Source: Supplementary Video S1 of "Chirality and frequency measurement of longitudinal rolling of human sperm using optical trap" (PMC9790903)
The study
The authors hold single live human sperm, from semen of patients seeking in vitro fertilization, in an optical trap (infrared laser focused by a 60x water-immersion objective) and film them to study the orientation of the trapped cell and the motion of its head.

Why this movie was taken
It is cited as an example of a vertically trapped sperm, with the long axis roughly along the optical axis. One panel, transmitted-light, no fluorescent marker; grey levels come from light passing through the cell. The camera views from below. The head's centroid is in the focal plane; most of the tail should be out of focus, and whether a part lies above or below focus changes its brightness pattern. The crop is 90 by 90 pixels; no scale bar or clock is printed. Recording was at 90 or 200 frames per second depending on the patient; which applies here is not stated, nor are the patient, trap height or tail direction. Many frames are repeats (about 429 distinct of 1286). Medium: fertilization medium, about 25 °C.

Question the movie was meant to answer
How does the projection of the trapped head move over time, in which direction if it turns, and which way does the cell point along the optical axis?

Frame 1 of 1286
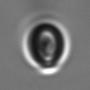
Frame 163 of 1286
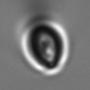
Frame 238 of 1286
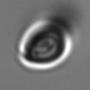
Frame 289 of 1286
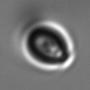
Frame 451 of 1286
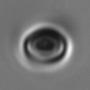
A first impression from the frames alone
The lean stays fixed in the laboratory while the head spins through it, as in a bent rotating cable. Seen: the narrow edge of the head points down (37, 74, 551), left (331, 367, 613) and lower right (289, 514), yet the dark shadow stays in the upper sector, with excursions to the right flank (184). In the sampled frames it does not appear on the lower or left-lower side. A rigid cell with a fixed bend, or a flat beat plane turning with the head, should carry the shadow round the outline at the roll rate. Inference: the cell may roll about a curved axis whose bend stays put in space, with the neck or proximal tail flexing as it turns, while the beat adds a side-to-side swing. An off-axis trap, steady flow or wall contact of the hidden tail could hold the lean instead.

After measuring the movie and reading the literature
Sperm head turns while its tail stays aside
In one laser-trapped human sperm filmed through about 40 head turns, the blurred tail shadow stayed on one side of the picture in 338 of 343 usable frames; a slightly tilted cell spinning about its own axis would explain this, but the cause was not tested.

The cause of what follows was not tested: there is no depth information, no flow measurement and no recentred trap.

What is seen concerns one trapped human sperm. Its flattened head turns clockwise 39.9 times in 429 distinct frames. If the tail leaned to one side and were carried round by the head, its blurred shadow should circle the outline. Instead the shadow stays within 90 degrees of its mean direction, near the top of the image, in 338 of 343 usable frames. R is 0.86 in the laboratory frame and 0.05 in the head's frame. The method can see a roll-locked signal: the head rim is 43% roll-locked, and adding the roll to the measured directions moves R to the head frame.

The lean is not absolute. A small part of the shadow follows roll (1-5%), and there is a swing at 0.25 cycle per frame in the head frame, perhaps the beat. In two short episodes the head tip points up-right and a faint shadow appears lower left by eye; measurement supports this in the first and hardly in the second.

Video2 repeats the effect, with counterclockwise roll and 383 of 384 usable frames on one side. Video5 does not: its tail visits all four quadrants, which the authors call precession. Thus 2 of 3 testable rolling cells hold a fixed side.

The first reader's bent-cable reading cannot be decided. A straight cell tilted from the optical axis and spinning about its own axis also casts a fixed shadow, and I prefer this at about 0.6. The tapered head end lies on average opposite the shadow (160 of 185 clearly tapered frames), but this equals a time-shifted null, and in Video2 the frame-by-frame agreement falls below the null. Head and tail therefore share an average side; co-movement is not shown. Outline elongation is weak and partly contaminated.

The two leans are 150-177 degrees apart depending on the measure, and the source labels the matching cells tail-down and tail-up. That fits a tilted trap axis and argues against one steady flow, but two cells may be opposite by chance. Wall contact is also possible; the authors describe it for other cells.

Figures 1 and 2 and the whole text were read; the lean is visible in Fig. 2B,C but not described. The nearest opened paper is the source itself, with rolling and precession. What is added is a count of a fixed lean in two cells, probably ordinary geometry.

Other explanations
1. Bent rotating cable, neck or proximal tail flexing once per roll under a lab-fixed bend: about 0.2. For: predicts the fixed lean; frame-by-frame head-tail co-movement was not found; necks can kink (about 45 deg, bovine, PMC8217517). Against: not needed; no direct sign of a bend. Can coexist with tilt.
2. Hidden tail held by a wall or debris: about 0.3 as the cause of the lean, overlapping with the tilt reading. For: the source reports tail-surface contact and pausing; roll slows in the two episodes. Against: 39.9 turns without a lasting stop. Untested.
3. Steady flow or drift: about 0.05. Against: Video2 leans the opposite way, though flow may differ between recordings. Untested.
4. Illumination gradient, compression or repeats: below 0.03. Against: opposite lean in Video2, circling tail in Video5, no identical kept frames.
5. Head rocking miscounted as rolling: below 0.03. Against: smooth steps and a 360-deg roll-locked taper (R 0.71).

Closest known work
Nearest opened: PMC9790903 (source, whole). Same cells; reports rolling with precession and prints frames in which the lean is visible. Left as new: a count of the lab-fixed, non-precessing lean during many turns, in 2 of 3 testable cells.
PMC10729817 (passages opened): free human sperm; head described as firmly attached and rotating as a whole, with precession. No trap.
PMC11809349 (passages opened): simulated spinning-top swimming, head tilt about a precession axis. No trap.
PMC8217517 (passages opened): beat-linked neck kinking, bovine; not roll-cancelling.
PMC10400645 (passages opened): ellipse angle of trapped sperm heads; no tail direction in the passages.
PMC3926395 (passages opened): rotation rates of trapped human sperm; no lean in the passages.
Not opened: PMC8249298 (search result), Chow 2017 and Schiffer 2020 (cited by the source).

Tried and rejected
First head mask leaked into the shadow and gave 21.8 turns; replaced. Video2 by the first dark measure gave R 0.55 because of a static background gradient; background removed. The absolute-contrast measure counts bright rim and misplaced the shadow in the two episodes; rerun dark-only. My earlier statement that the episodes lay below the signal cut was wrong: several frames are usable. My earlier by-eye claim that the tip moves with the shadow was tested and not supported beyond a shared average side. Video5's head-roll track is unreliable (81 failed frames); only its tail direction is used. First injected control returned nan; rerun.

